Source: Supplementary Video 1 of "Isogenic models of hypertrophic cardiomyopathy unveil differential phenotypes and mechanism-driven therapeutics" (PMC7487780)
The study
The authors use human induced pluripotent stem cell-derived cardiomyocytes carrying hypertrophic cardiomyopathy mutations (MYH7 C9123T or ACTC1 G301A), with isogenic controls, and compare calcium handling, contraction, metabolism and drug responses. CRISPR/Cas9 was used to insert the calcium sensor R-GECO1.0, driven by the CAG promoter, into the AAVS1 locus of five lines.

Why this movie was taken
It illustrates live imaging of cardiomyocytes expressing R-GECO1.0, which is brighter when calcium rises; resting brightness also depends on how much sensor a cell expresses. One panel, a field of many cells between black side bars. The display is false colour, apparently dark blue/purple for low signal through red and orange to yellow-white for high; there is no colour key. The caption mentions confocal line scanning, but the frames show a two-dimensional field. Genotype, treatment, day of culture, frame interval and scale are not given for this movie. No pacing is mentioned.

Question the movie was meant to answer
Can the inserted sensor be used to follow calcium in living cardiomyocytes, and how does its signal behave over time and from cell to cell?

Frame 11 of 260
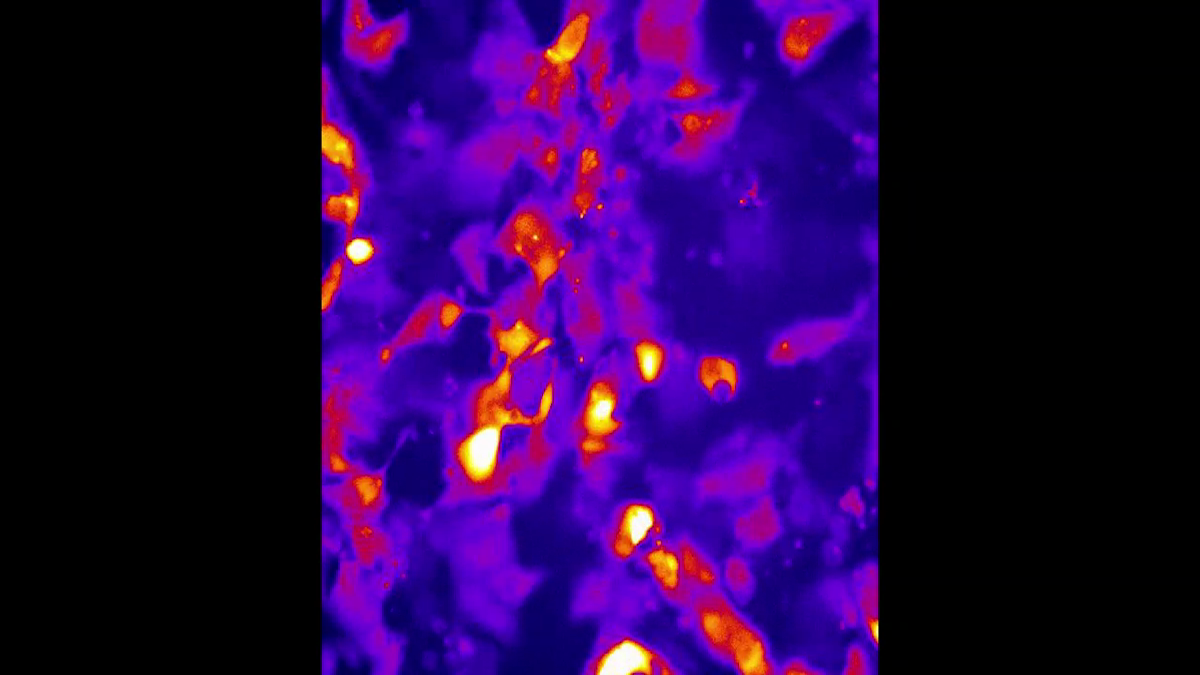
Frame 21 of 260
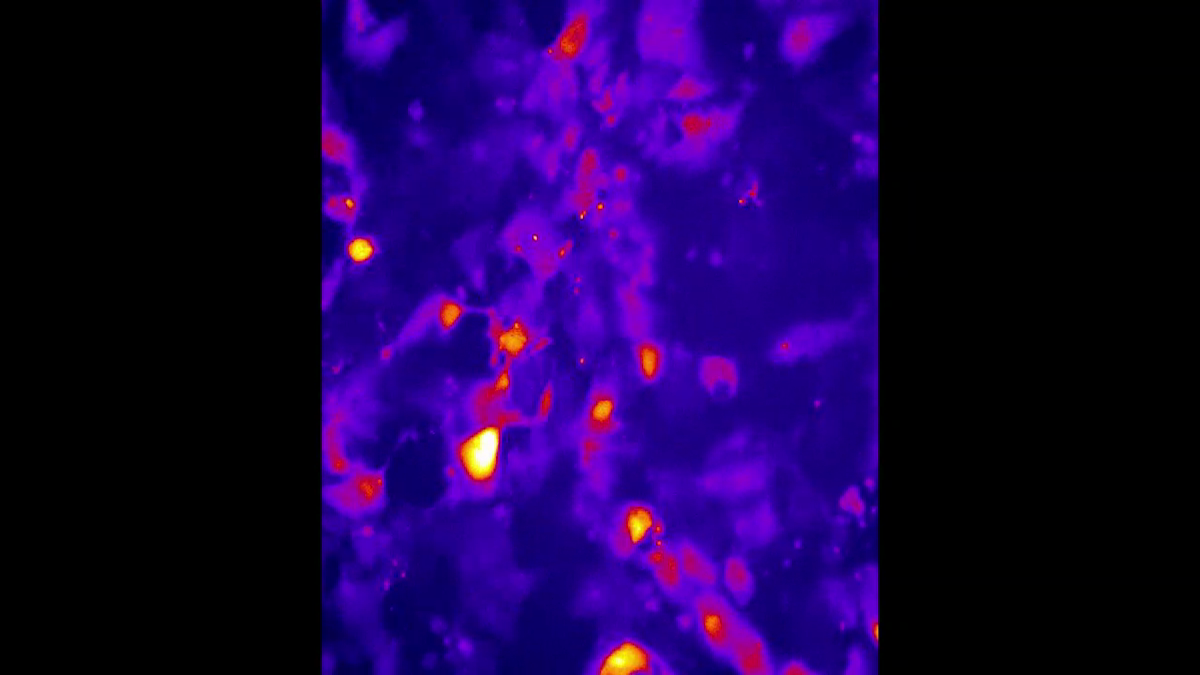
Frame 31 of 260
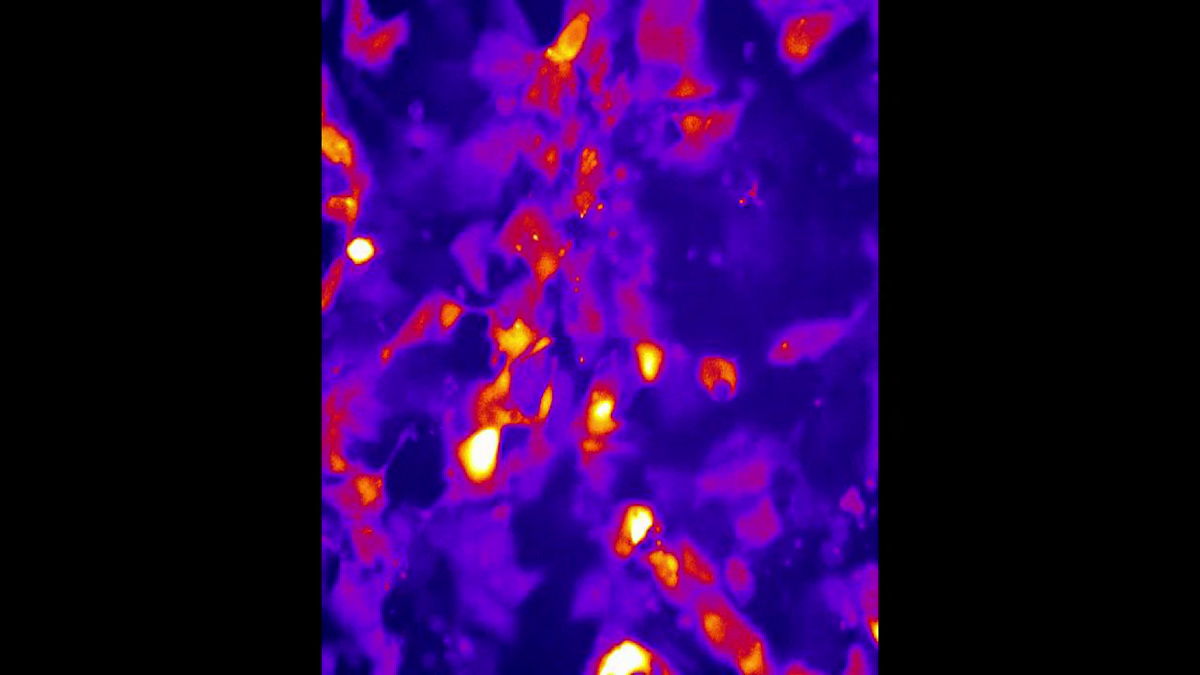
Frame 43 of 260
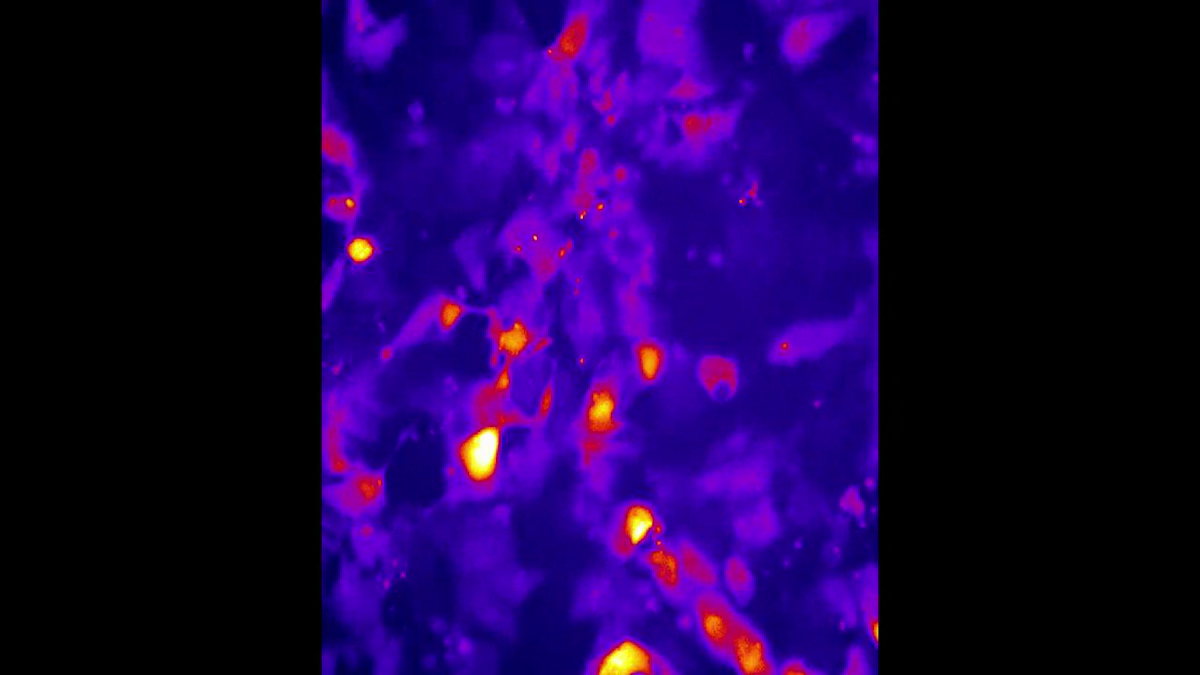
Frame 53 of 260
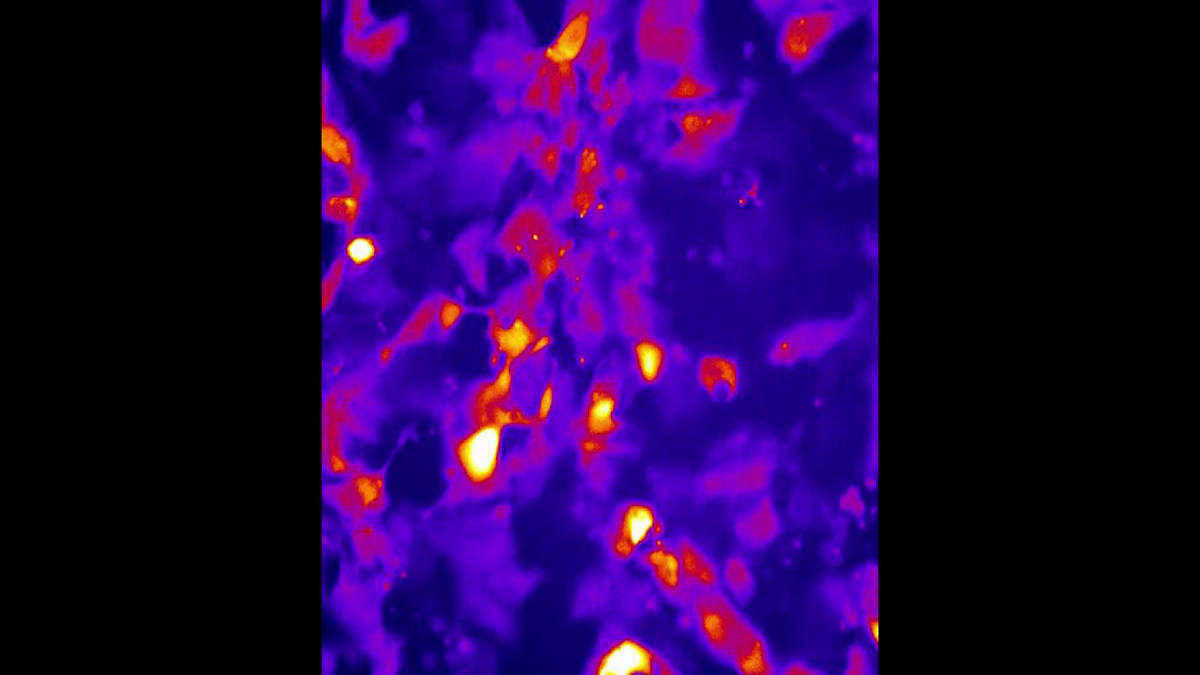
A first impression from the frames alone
A fixed leading region starts the shared beats, and the lower end of the elongated group brightens earliest. Seen: when a sample falls inside an upstroke (near frames 6, 62, 116, 172, 226), the lower elongated group and compact cell are up while upper, narrow and round cells are still low. Near frames 41, 97 and 151, only the lower end of the elongated group has begun to brighten before the field-wide rise. Inference: the beat probably enters from the lower edge or just outside the field, passes up the elongated group and reaches the upper cells about 3 frames later, in a beat of about 18 frames. A diastolic calcium ramp in a pacemaker-like cell could also give the early partial rise. However, the beat period nearly matches a whole number of samples, so these frames repeat the same phase and are not fully independent. They are also compatible with simply catching the start of an ordinary upstroke.

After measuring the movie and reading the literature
Repeatable beat order, but no proven starting region
In all five images caught during a rising beat the same two spots in this sheet of heart cells are among the brightest for their range, but line-by-line imaging and differences in pulse length could produce much of that order, so the movie cannot show where the beat starts.

Do these heart cells start their shared beat at one fixed place? The test that would settle it, true onset times with the scan direction known, cannot be run: neither is given, and the paper has no second movie.

The order itself is mostly confirmed. The file holds 52 distinct images and a beat lasts 3.66 of them. In 5 of 5 upstroke images the lower end of the elongated group ranks first of 22 unsaturated regions, and the compact cell second (4 of 5) or third. On an unselected grid of 466 blocks they average at or above the 97th and 94th percentiles. These images share nearly the same beat phase, so they are not independent, and two partly saturated regions I had set aside outrank the compact cell in image 1. Near frames 41, 97 and 151 the lower end is furthest up, but other lower cells have also begun, so 'only' is wrong.

What causes the order is untested. The Methods describe a point-scanning microscope, on which rows are recorded at different times. The field gradient has the same slope at 20% rise, half rise and half fall and leaves duration unchanged, as a pure delay would, whether from scanning or conduction. Correcting for a top-to-bottom scan changes the leader to the compact or the top-right cell; the opposite scan keeps the lower end first. If the paper's beat rates and 40x lens apply, the wave would be about ten times slower than reported monolayers; this is inference.

The two spots also have briefer transients. Synthetic shortening produces an apparent early rise large enough for the compact cell's lead over the upper part of the group, but about half of the lower end's. Against my reading, the lower end stays early after a linear gradient is removed (5 of 5 blocks in the lowest 4%), and the onset order runs up the elongated group as the first reader proposed. Each step is small enough for scanning to make, so that wave is neither shown nor excluded. Scanning alone fails in 2 of 9 nearby pairs, both involving one dim, late patch. No diastolic ramp is visible at the phase minimum, at sparse sampling.

All the source paper's figures were opened; none shows timing between cells. Repeated initiation sites are known from rat monolayers (PMC4452796). What remains is a repeatable order in one field whose origin and direction cannot be told. Timestamps, or rescanning the field rotated by 180 degrees, would decide.

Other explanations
1. True wave entering from below and passing up the elongated group (first reader). For: onset order at 15% rise is lower end 0.60, middle 0.64, upper part 0.71, compact 0.71, oval 0.84, narrow 0.99, upper cell 1.06 image, which is the order such a wave would give; local residual at the lower end. Against or missing: both steps along the group (-0.04 and -0.07 image) lie within what a full-interval scan could make (0.06 and 0.06-0.09); scan direction unknown; implied speed low. Probability 0.25.
2. Scan delay alone. Of 9 nearby pairs bootstrapped, 2 exceed any single-axis scan of up to one interval at 20% rise: compact-narrow -0.32 (95% -0.50 to -0.20; limit 0.14) and oval-narrow -0.24 (-0.36 to -0.16; limit 0.06). Both use the same dim patch. The other 7 do not clearly exceed the limit, including compact-star, -0.25 (-0.39 to -0.15; limit 0.17). So scan alone fails only for that patch, which may simply rise late. Probability 0.08.
3. Diastolic ramp in a pacemaker-like cell. For: lower end partly risen near frames 41, 97, 151. Against: other low cells are rising too, and the lower end is flat in the 5 phase-minimum images (0.08, 0.02, 0.04, -0.05, -0.06). Sampling too sparse to exclude it. Probability 0.04.
4. Display or motion. False colour was inverted approximately; saturated regions distort. Lower end is unsaturated and does not move; the compact cell has 6% saturated pixels and small motion. Probability 0.03.

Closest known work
Nearest: PMC4452796 (opened, passages): calcium maps of spontaneous neonatal rat monolayers; 1.3 activation sites per dish on glass, 2.8 on softer PDMS, beats often arising from one repeated site. Same: repeated fixed initiation site. Differs: whole dish, rat, timed recording.
PMC9583221 (opened, passages): hiPSC-CM subtypes; monolayer conduction 1.16-3.09 cm/s at day 7; nodal end consistently paces composite tissues. Differs: voltage mapping, engineered subtypes.
PMC4710702 (opened, passages): regional calcium synchrony in iPS-CM clusters; the passages read show no leader cell.
PMC10487143 (opened, passages): optical mapping review; uses half-upstroke as calcium activation time.
Left as new: only that one R-GECO field shows such an order at coarse sampling, with briefer transients in two early spots; no new principle.

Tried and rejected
My own earlier argument that the upper part of the elongated group is not early, and so breaks a wave route, is withdrawn: at 15-20% rise it equals the compact cell. My claim that the gradient along the group is steeper than a scan allows came from harmonic lags, which mix in transient duration; at onset it is within the limit. Summed RGB is not monotonic in this false colour and gave nonsense lags; red channel agreed for the compact cell (-0.24). Lags near 3.3 in a check are about -0.35 after wrapping by one period. Brightness and amplitude: rho 0.11 and 0.05 with onset. Onset below 20% is poorly resolved because few phases are sampled. Search on raster delay found nothing useful.

